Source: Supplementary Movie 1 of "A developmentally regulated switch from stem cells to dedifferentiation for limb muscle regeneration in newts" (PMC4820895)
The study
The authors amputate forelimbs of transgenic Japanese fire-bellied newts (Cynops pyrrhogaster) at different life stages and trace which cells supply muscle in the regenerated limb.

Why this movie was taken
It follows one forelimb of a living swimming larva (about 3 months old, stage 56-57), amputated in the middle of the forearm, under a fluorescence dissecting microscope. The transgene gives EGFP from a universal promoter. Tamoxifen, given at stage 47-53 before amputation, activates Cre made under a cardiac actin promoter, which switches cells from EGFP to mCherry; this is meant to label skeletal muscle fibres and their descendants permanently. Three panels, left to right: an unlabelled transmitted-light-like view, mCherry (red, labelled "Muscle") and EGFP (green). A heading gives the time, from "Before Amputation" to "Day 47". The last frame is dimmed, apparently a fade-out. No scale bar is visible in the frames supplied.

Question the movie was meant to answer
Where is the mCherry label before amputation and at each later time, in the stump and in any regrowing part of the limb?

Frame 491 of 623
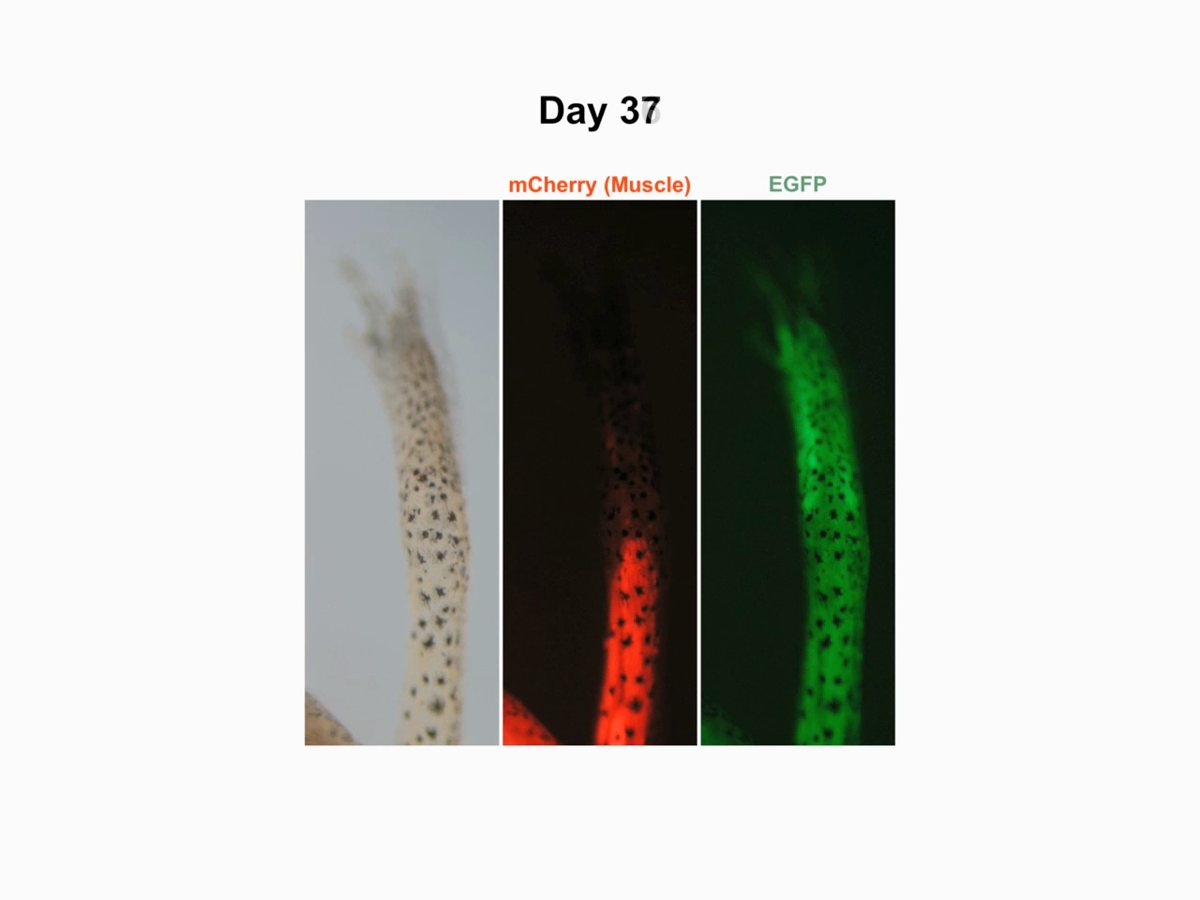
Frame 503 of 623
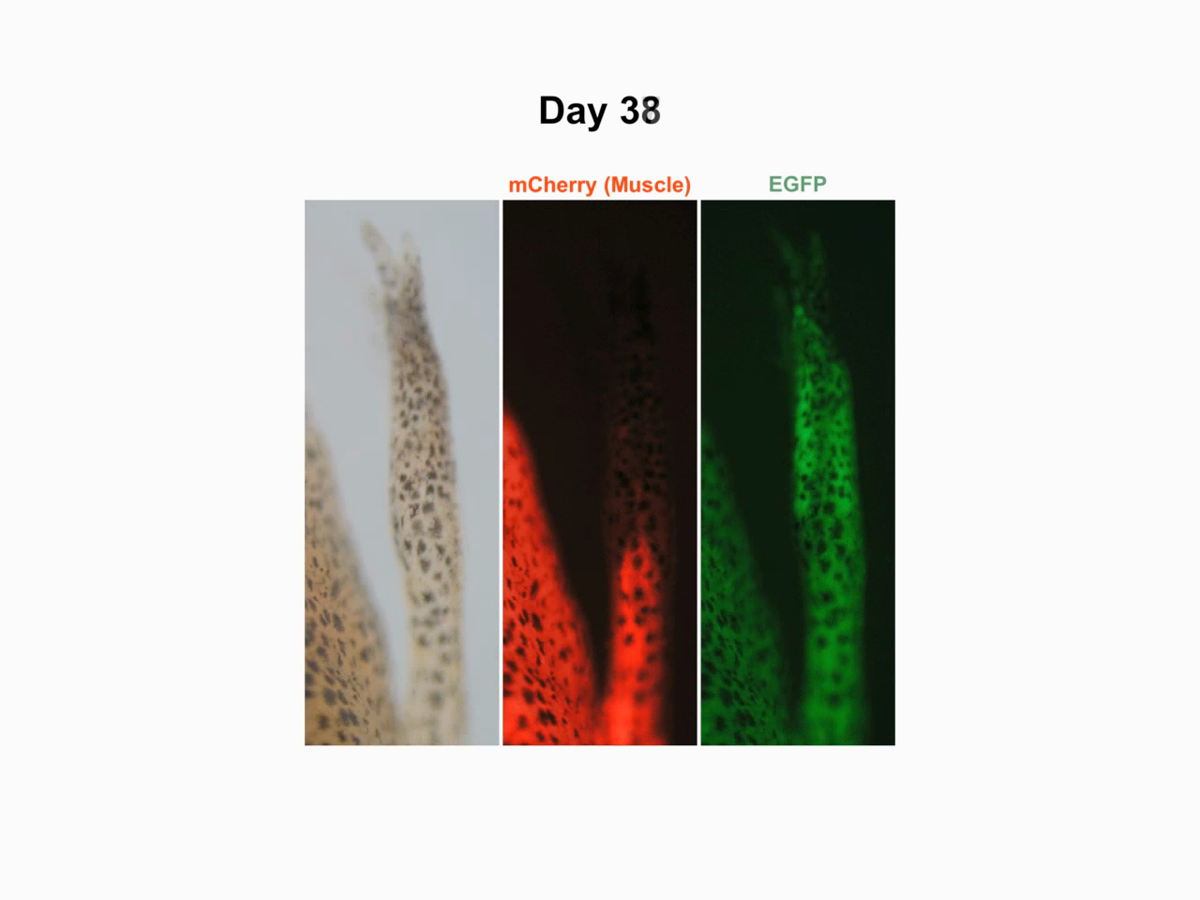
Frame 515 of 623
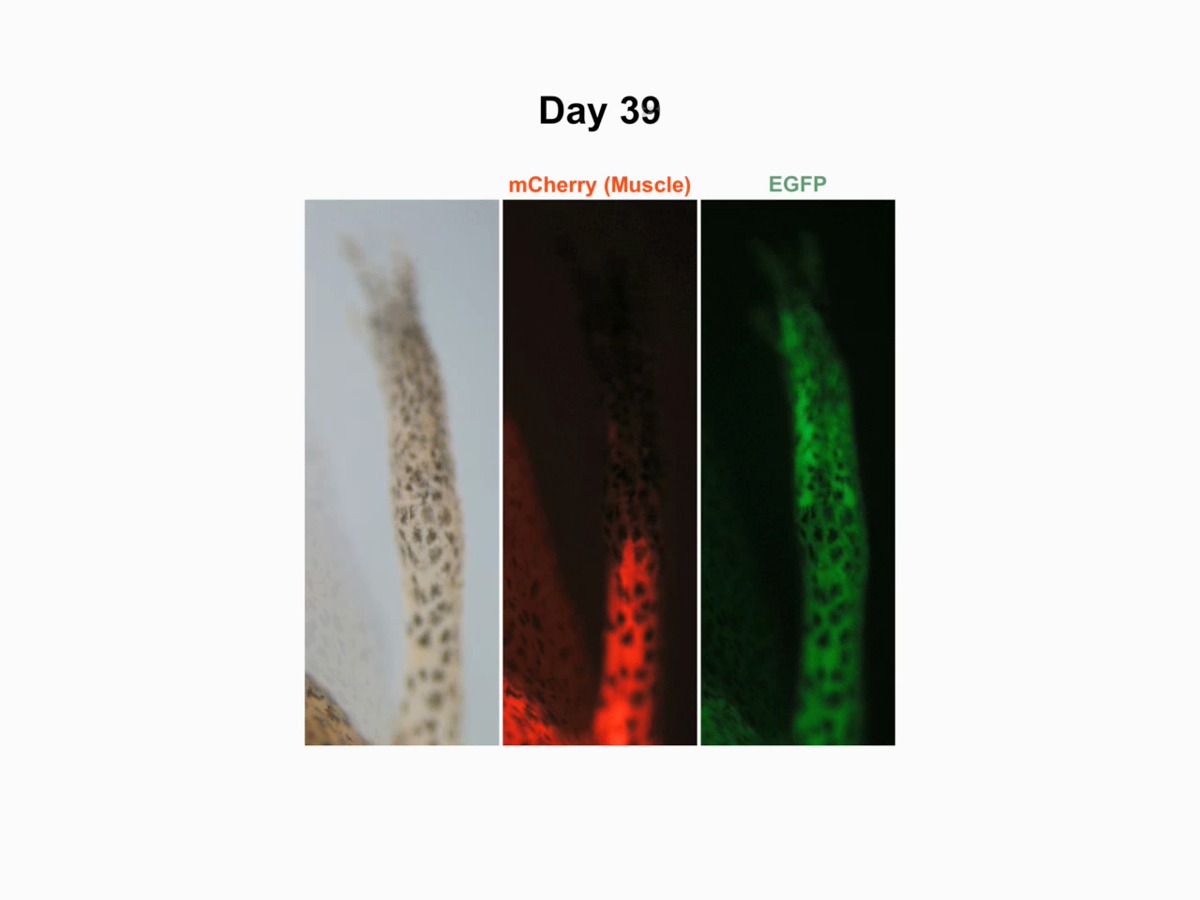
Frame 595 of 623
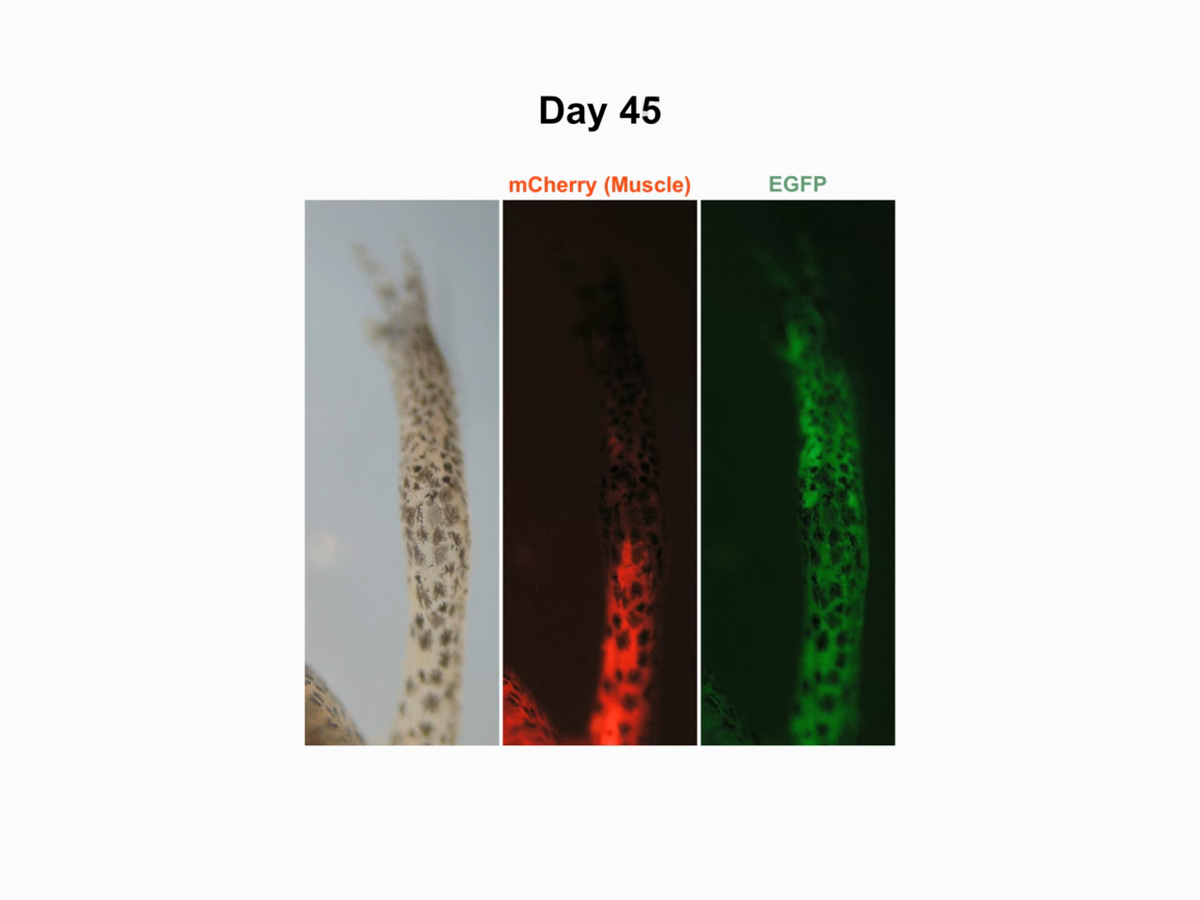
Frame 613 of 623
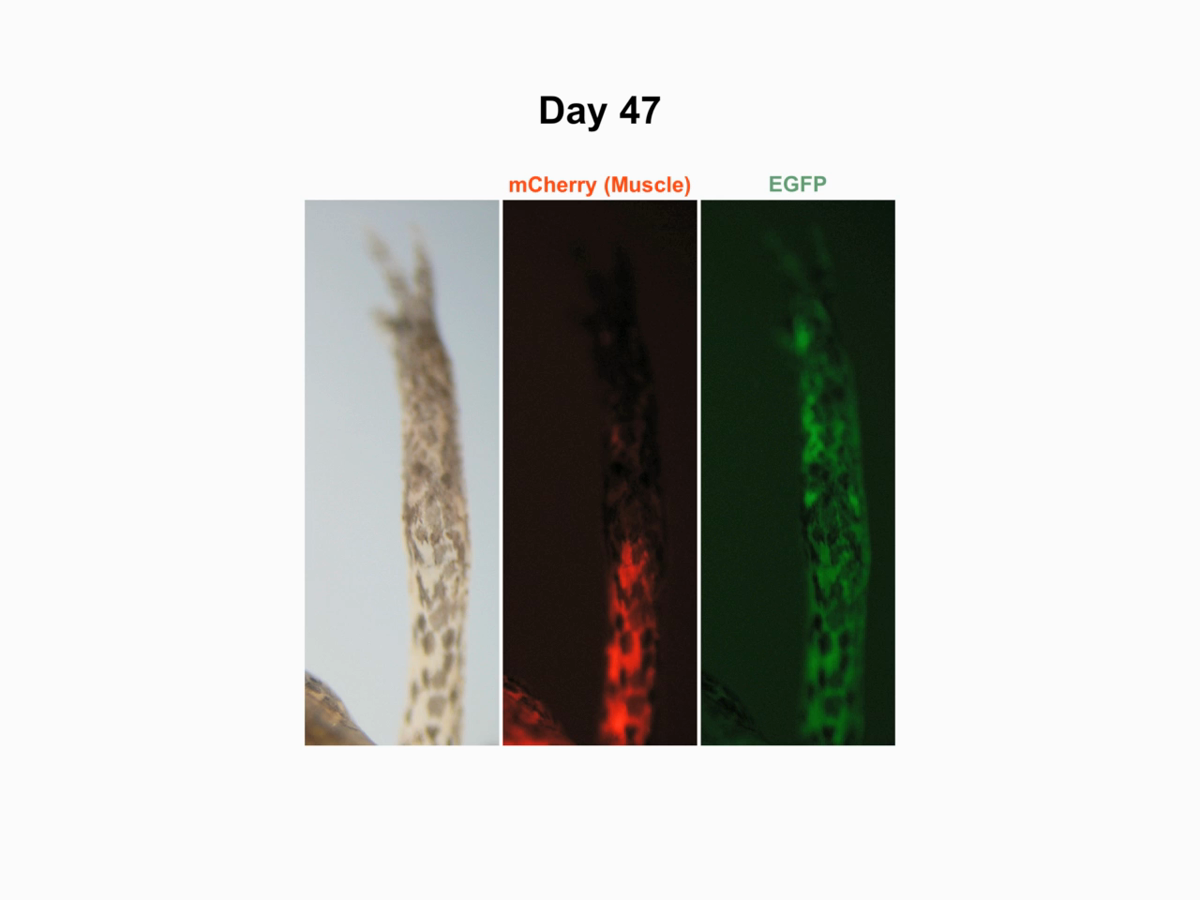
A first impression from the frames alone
A lasting, brightening mCherry-channel patch appears only once the new forearm should be differentiating. Seen: a small patch is barely visible on day 34, clear by day 37 and brightest about days 45-47. It keeps its place through changes in pigment and posture and does not spread. Equally bright EGFP elsewhere has far less mCherry. Established: new muscle fibres would switch on the cardiac actin promoter again. Inference: a few fibre-derived cells or a short labelled fibre are possible. A further explanation, not raised in the notes, is that newly formed fibres made Cre and switched late through leaky activity or residual tamoxifen. The patch would then mark new muscle without any descent from old fibres. The late onset and fixed place fit local switching at least as well as migration from the stump. Autofluorescent pigment also remains open.

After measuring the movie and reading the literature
Late red patch in a regrown newt forearm
In one regrowing newt forearm, a small spot in the red muscle-label channel emerges about five weeks after amputation, stays in one region and brightens, but the authors already mark it with arrowheads, show sections of matching limbs, and propose a late, drug-independent switching of the label rather than old muscle moving in.

What settles the cause cannot be tested here: there is no regenerate never given tamoxifen, and no section or genotype of this limb's patch. What follows separates what is seen in one limb from what is proposed.

Seen. A small red patch emerges on one edge of the regrown forearm. It is marginal on days 32-35, clear on day 37 and strongest on day 46. It exceeds all three comparison boxes on the new limb in 17 of 19 held stills, and in 10 of 10 from day 37. It lies about 1.6-2 limb widths beyond the stump's red front and does not steadily enlarge. Equally EGFP-bright pixels elsewhere have a median red excess of about 2 counts, against about 40 in the patch, so bleed-through alone does not explain it.

Against a stronger claim: the rise over days 28-47 survives correction for sharpness (partial correlation 0.93, n=19), but within days 37-47 it is not significant (p=0.067, n=10) and contrast follows focus. Red just beyond the stump front matches or exceeds the patch in 11 of 19 stills, and the measured peak wanders by some 30 pixels without registration. The stump is saturated. Fixed place and brightening are thus qualitative.

Already reported. Fig. 1b shows this limb with arrowheads at the patch on days 37 and 47, captioned flexor muscle for digits. The paper reports red mononucleated cells in 9 of 9 late regenerating limbs, 0 of 15 blastemas and 0 of 40 animals before amputation. Its day-26 sections show such cells with no evident overlap with the flexor fibres; by day 48 flexor fibres are red.

Mechanism, untested. The authors infer tamoxifen-independent recombination in fibroblast-like cells that later fuse with, or become, fibres. The first reader's core idea, local late switching, is therefore theirs too. The reader's version, new fibres switching themselves on, fits less well with unlabelled day-26 fibres but could contribute. Fibroblast identity is a proposal: the Pax7 figure carries no mCherry and has a few Pax7-positive nuclei in the area. Residual drug is less likely given weeks between treatment and amputation, but not excluded. Descent from stump fibres keeps about 10%.

Nearest work is the source paper. Tamoxifen-independent CreERT2 activity in mice and fibroblast nuclei in embryonic limb muscle make the proposal plausible without testing it in newts. The only other movie cannot test it.

Verdict: real in this limb, and already reported and explained by the authors. I add a single-limb time course and no new biology.

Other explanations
(1) Fibre-derived cells or fragments from the stump, about 10%. For: permanent label; a red extension just beyond the front is as bright as or brighter than the patch in 11 of 19 stills. Against: no travelling signal seen; 0/15 blastemas. A live dissecting view could miss single cells. (2) New fibres switching Cre on themselves (the first reader's version), up to 25% as a contributor. For: muscle promoter, red fibres on d48. Against: d26 MHC+ flexor fibres lack mCherry while nearby mononucleated cells have it. (3) Residual tamoxifen instead of spontaneous Cre activity: not separable. Drug for 2-3 weeks from about 1.5 months, amputation at about 3 months, so inferred gap of weeks before amputation and about a further month before the patch. This makes residual drug less likely, not excluded. (4) Autofluorescence or EGFP bleed-through, about 4%. For: EGFP is bright there. Against: EGFP-matched pixels, separate filter sets, red fibres in sections. No spectrum exists. (5) Focus, transparency or display scaling: shapes the d37-47 fluctuations (rho 0.66 with sharpness) but not the d28-47 rise (partial 0.93). Unequal exposure cannot be excluded.

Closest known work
Nearest: PMC4820895 (source, opened): same limb, same patch, same explanation. What is left as new is only a brightness time course from 1 limb. PMC9343386 (opened at keyword passages): the group's 2022 Cynops follow-up; passages read concern muscle fibres in culture, not a late flexor patch. PMC7000517 (opened at passages): tamoxifen-independent CreERT2 recombination in mouse lines; same class of mechanism, different animal, promoters and tissues. PMC8219714 (opened at passages): connective-tissue fibroblast nuclei enter limb myotubes near tendons during development; parallels the proposed fusion, not newt regeneration. PMC8219707 (not opened; abstract opening only): fibroblast fusion at myotendinous junctions.

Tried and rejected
EGFP bleed-through or a clear skin window as sole cause: rejected by EGFP-matched pixels. Random bright spot: rejected from d37, 10 of 10 stills above all comparison boxes. Sharpness as the cause of the whole rise: rejected (partial correlation 0.93, n=19), but not for d37-47 alone. Patch/stump ratio: rejected, stump saturated. Free maximum search: picked the near-front signal on d33-36 and d39 and background on d28, so a fixed box was used. My earlier tighter position range (rows 150-164) is withdrawn; with all stills it is rows 149-181. Day 34 as an exact onset: rejected; d32-35 are equally marginal.

